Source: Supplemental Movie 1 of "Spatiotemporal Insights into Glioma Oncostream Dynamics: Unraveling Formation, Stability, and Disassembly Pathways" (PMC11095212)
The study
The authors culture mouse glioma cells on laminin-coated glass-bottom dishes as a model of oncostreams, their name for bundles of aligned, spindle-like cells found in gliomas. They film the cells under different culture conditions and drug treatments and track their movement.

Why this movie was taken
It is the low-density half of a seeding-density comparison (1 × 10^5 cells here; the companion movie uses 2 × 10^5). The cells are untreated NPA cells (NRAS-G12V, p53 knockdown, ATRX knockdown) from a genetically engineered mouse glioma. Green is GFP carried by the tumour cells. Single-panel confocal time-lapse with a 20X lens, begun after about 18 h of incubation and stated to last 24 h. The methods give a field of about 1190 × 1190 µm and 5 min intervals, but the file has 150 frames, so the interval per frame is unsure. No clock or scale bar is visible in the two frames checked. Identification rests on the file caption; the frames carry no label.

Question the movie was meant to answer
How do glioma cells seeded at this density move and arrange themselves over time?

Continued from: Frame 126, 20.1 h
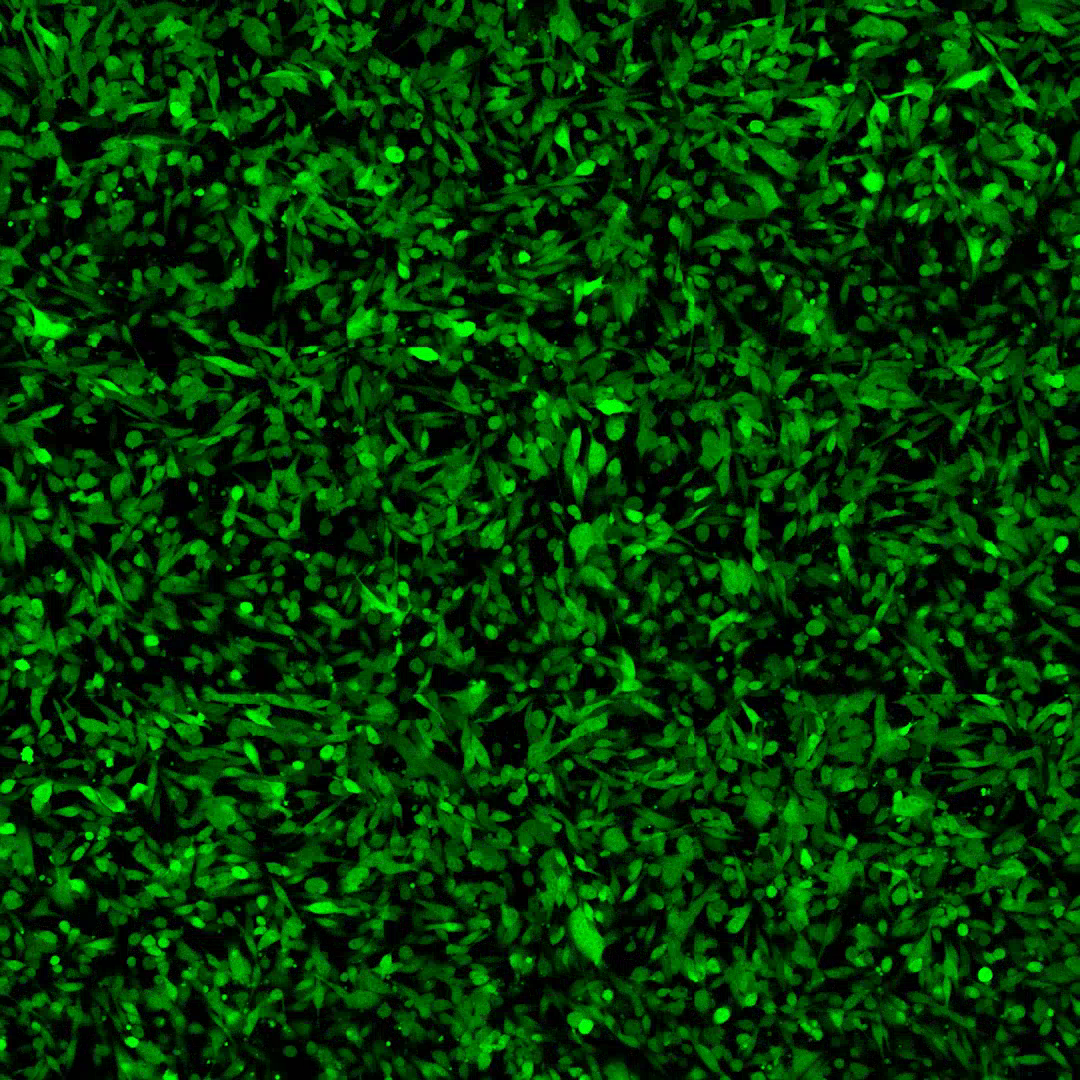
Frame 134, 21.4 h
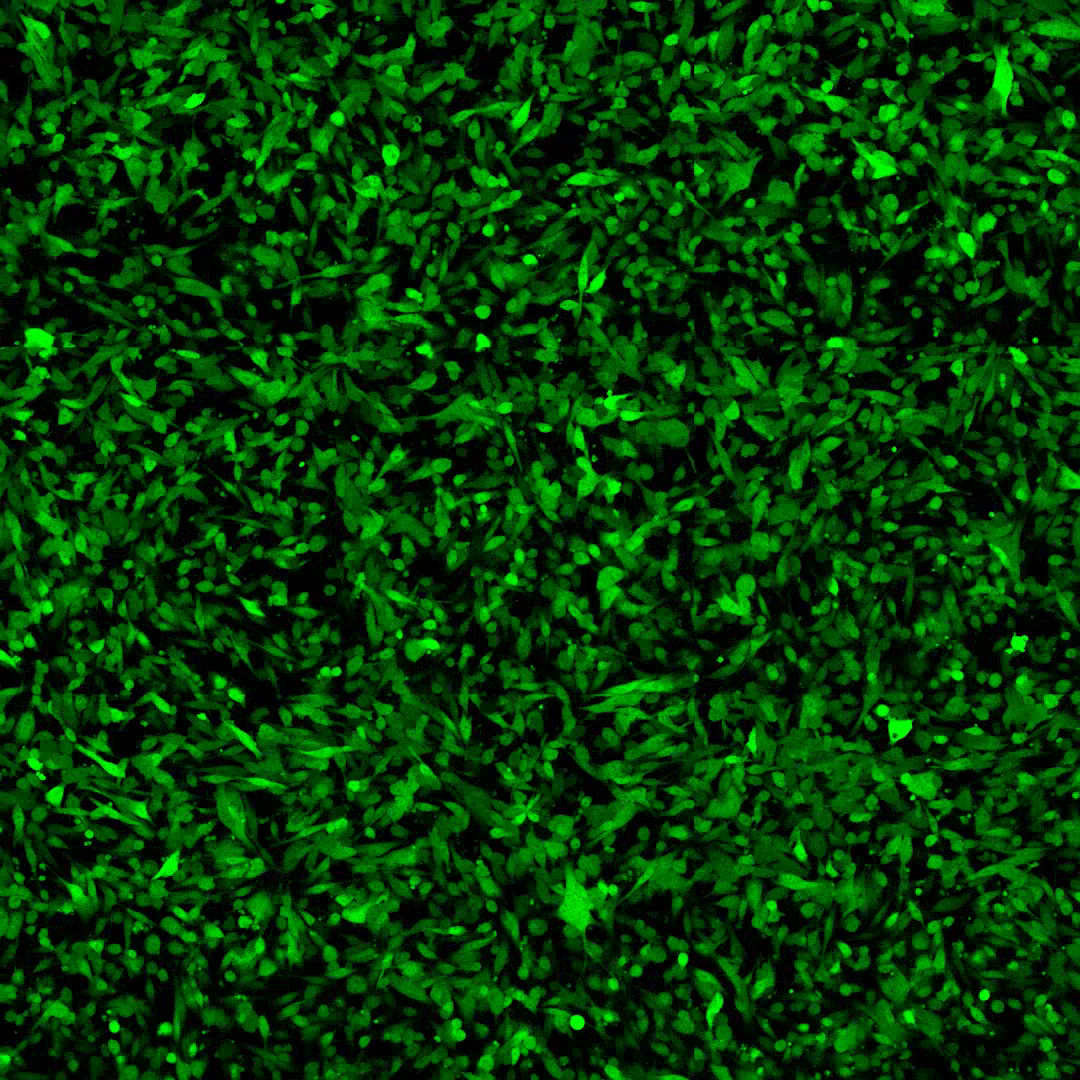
The glioma cells have dissolved one steep patch while a shallow-angled one forms, so alignment is still being redistributed rather than extended into a stream. Steep spindles at the field's centre stay side by side until about 21.3 h, then scatter abruptly by 21.4 h. Below and slightly to one side, several long spindles already share a shallow axis by 20.6-20.9 h and still do at 21.4 h, so the two patches coexist for a time. Flank contact probably favours such packing, while each cell's own repolarisation undoes it.

Above centre, two adjoining bright bodies give way by 20.6 h to a prominent round cell, which stays nearly in place until 21.3 h and looks smaller and pointed by 21.4 h. This duration would suit mitosis, but no daughter pair is clear, so rounding and respreading remains possible.

The bright spindle near the upper-right edge switches from a shallow to a steep axis by 21.3 h. The elongated cell near the bottom edge instead spreads into a multi-armed star, probably through competing actin-driven protrusions, although overlapping neighbours could contribute.

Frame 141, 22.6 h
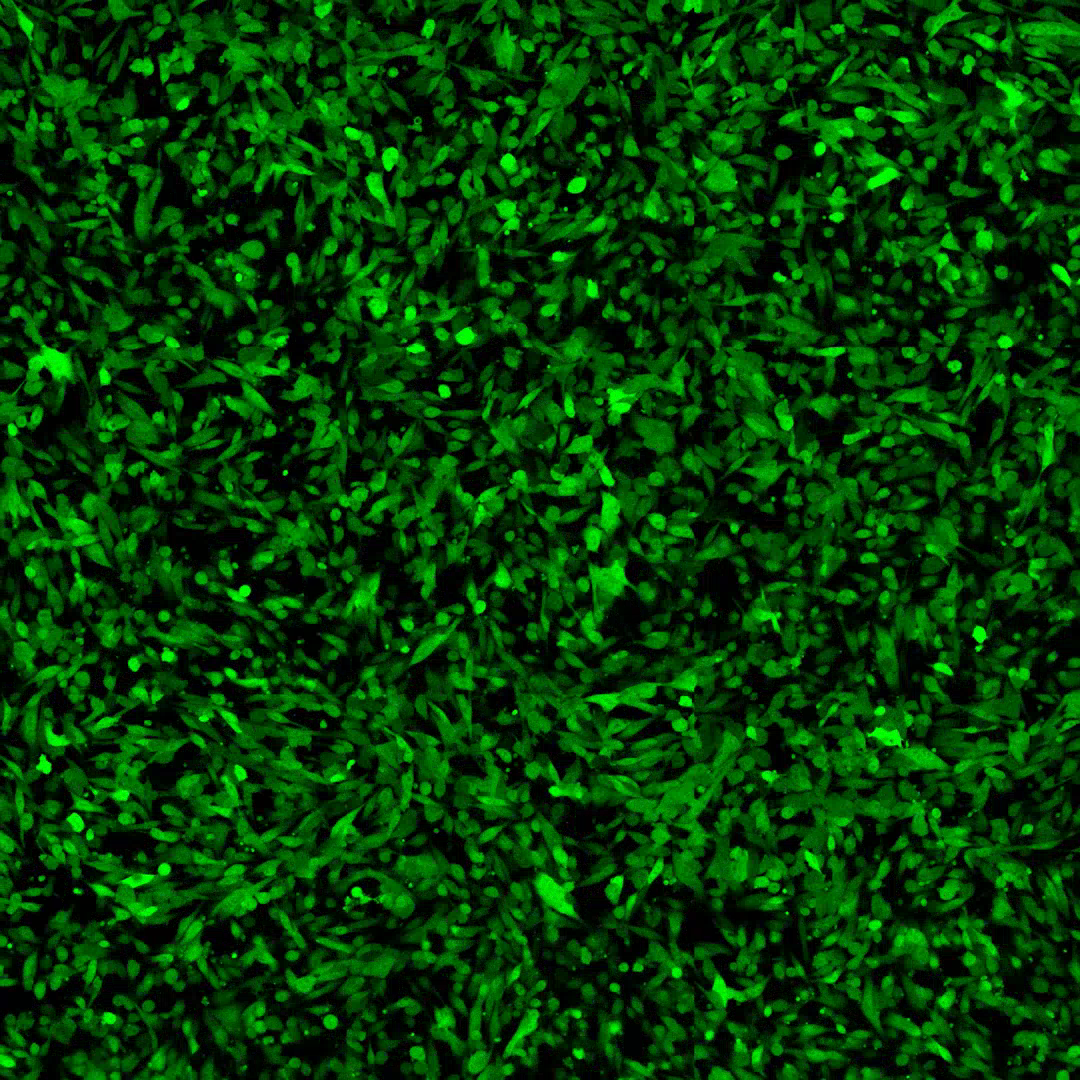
The glioma cells have kept and extended their newest aligned patch rather than dispersing it, the broadest order in recent intervals, though still short of a continuous stream. Just below centre, the shallow-angled spindles persist, and by 22.2-22.6 h neighbours curve around them, diagonal on one flank and rising on the other. The gradual turn in axis suggests that flank contact is coordinating adjacent cells, but it does not show that they travel together. Gaps open just above the patch, so cells may be redistributing toward it.

Individual cells also resolve onto single axes. The star-shaped cell near the bottom edge loses its arms by 22.2 h and becomes a tapered spindle, probably as one actin-driven front prevails and myosin retracts the others. Above the patch, a lumpy cell lengthens into a spindle from 21.9 h almost in place. Polarity still remains reversible elsewhere: the bright spindle near the upper-right edge shortens and broadens, while the cell by the left edge spreads several arms.

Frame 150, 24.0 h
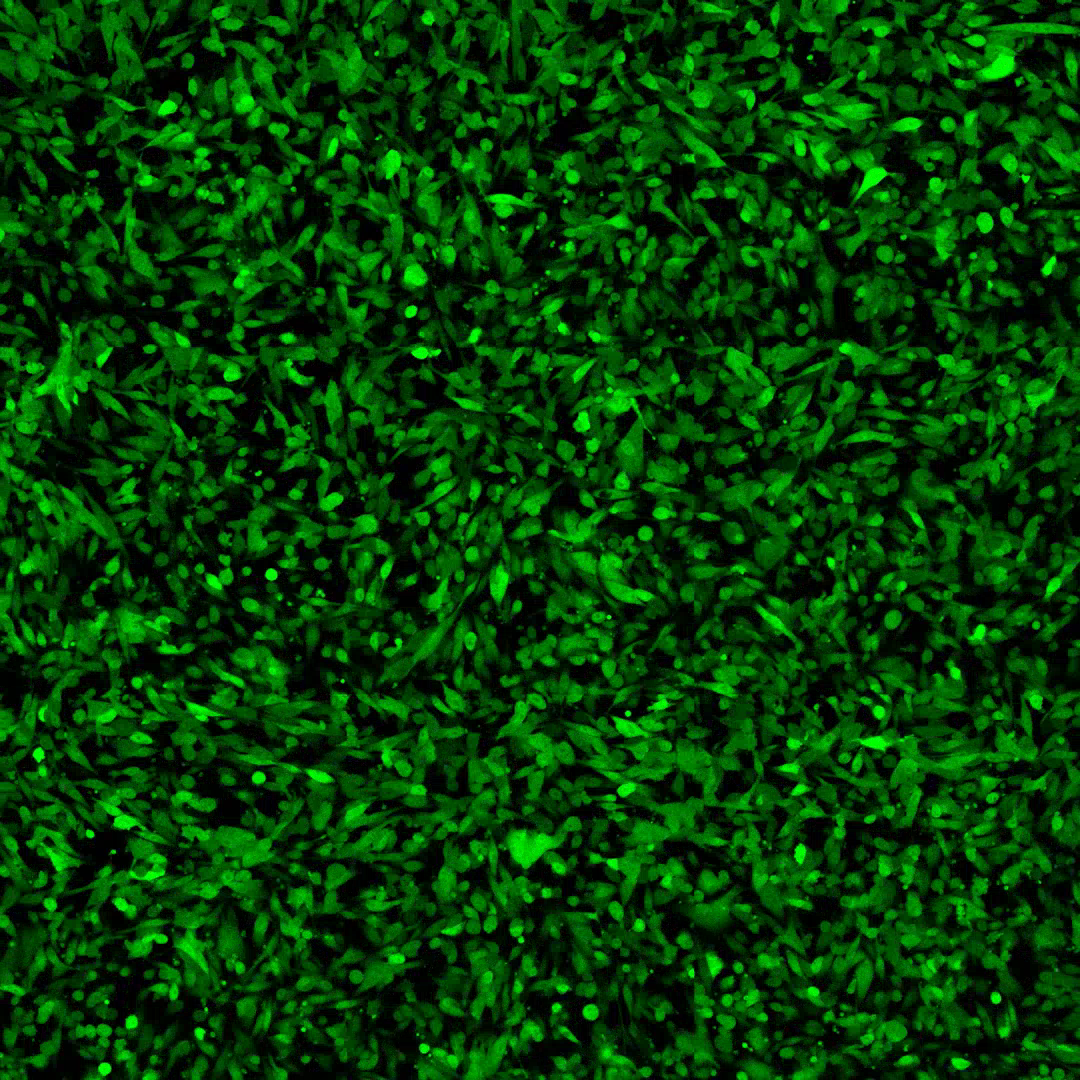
The glioma cells have broken up part of the newest aligned patch while the lower-left one re-forms, so the movie ends with local order and no continuous stream. Just below centre, the curved array gives way to shorter cells at mixed axes from about 23.2 h, while shallow-angled spindles farther left, loosened at 22.7 h, are well aligned again by 23.8-24.0 h. The gaps above the old array largely fill, consistent with crawling cells redistributing into free space.

Amid this turnover, one large diagonal spindle keeps its place and axis, probably through balanced traction at both ends. Below it, the bright tapered cell compacts by 23.0 h, moves tens of micrometres toward the patch and spreads into a broad, pointed shape, again losing its single axis. The cell by the left edge compacts, then stretches steeply with several arms.

Over the day GFP-positive cover rose from about 41% to 58% of the field and gaps halved, yet alignment over about 100 µm ended below its level in the first 3 h. Filling space was therefore not enough to build streams here. Contact probably built order repeatedly, while individual repolarisation and movement kept dispersing it.

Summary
These glioma cells probably crawl by actin-driven protrusion, integrin grip on laminin and myosin-driven retraction, while contact with neighbours' flanks turns spindles parallel. They began touching and mostly elongated, with shared axes only in small patches. Movement between frames roughly doubled over the first 8 h, then slowed slightly. Meanwhile local alignment fell: patches about 100 µm wide with a shared axis were most extensive at 0-3 h, lost about two thirds of their area by 10 h and recovered only partly after 19 h. Cell elongation changed little, so lost alignment rather than general rounding explains the fall. Patches came and went: an arch near the centre at 14.2 h was lost by 15.3 h, a steep central patch lasted from about 19.8 to 21.3 h, and the array below centre peaked at 22.6 h and loosened by 23.2 h.

GFP-positive cover rose from about 41% to 58% and gaps halved. Division contributed: at least six cells rounded and split into two similar halves (3.2, 9.8, 11.8, 12.2, 13.0 and 13.5 h). One bulky cell split into three or more bodies at 10.1 h, and another fragmented at 14.0 h, probably by apoptosis. Spreading and immigration may also add cover.

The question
At this density, the cells move actively but individually, changing axis and partners over hours, and arrange into patches of parallel spindles rather than streams. Filling half of the remaining space did not increase alignment.

The companion movie at twice the seeding density gives the contrast. With similar starting cover (about 44%), its local order rose from 0.33 to 0.55 (here 0.29 to 0.23), long streams formed, and later frames changed much less from one to the next. This fits a density effect, and in a model of elongated glioma cells higher density also favours streams [PMC7244185]. However, each condition is one field, and covers are so similar at the start that another culture difference could contribute. Durations assume 24 h and a constant interval. One GFP channel does not always separate turning from replacement.

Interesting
1. The lower-left patch is a standing feature: in most sampled frames from 1 h on, the best-aligned part of the field lies there, on nearly the same shallow axis. It weakens near 10 h and 17 h, then returns. Averaged over the day, its order is about four times the field's median. A laminin or substrate cue could bias cells there, or cells may inherit orientation from neighbours. I am confident of the persistence, not the cause. Repeated fields with labelled laminin would test it.

2. A bright round body near the lower-right corner stays within about 10 µm until 20.3 h, then drifts, dims and is lost at about 21.3 h; the round body near there at 24.0 h is a different one. It could be an arrested, poorly adherent or dying cell. Its track is certain; its identity is not. A DNA dye, phospho-histone H3 and a death dye would distinguish these options.

3. Rounding has several outcomes: even division, respreading on a new axis, splitting into several bodies, or fragmentation. The very large cells that rounded for 1-2 h did not divide evenly, plausible for polyploid cells with p53 depleted, since p53 loss promotes multipolar mitosis in tetraploid cells [PMC3208627]. I am confident of the shapes, less of the causes. Imaging chromosomes, centrosomes and a caspase reporter would test it.

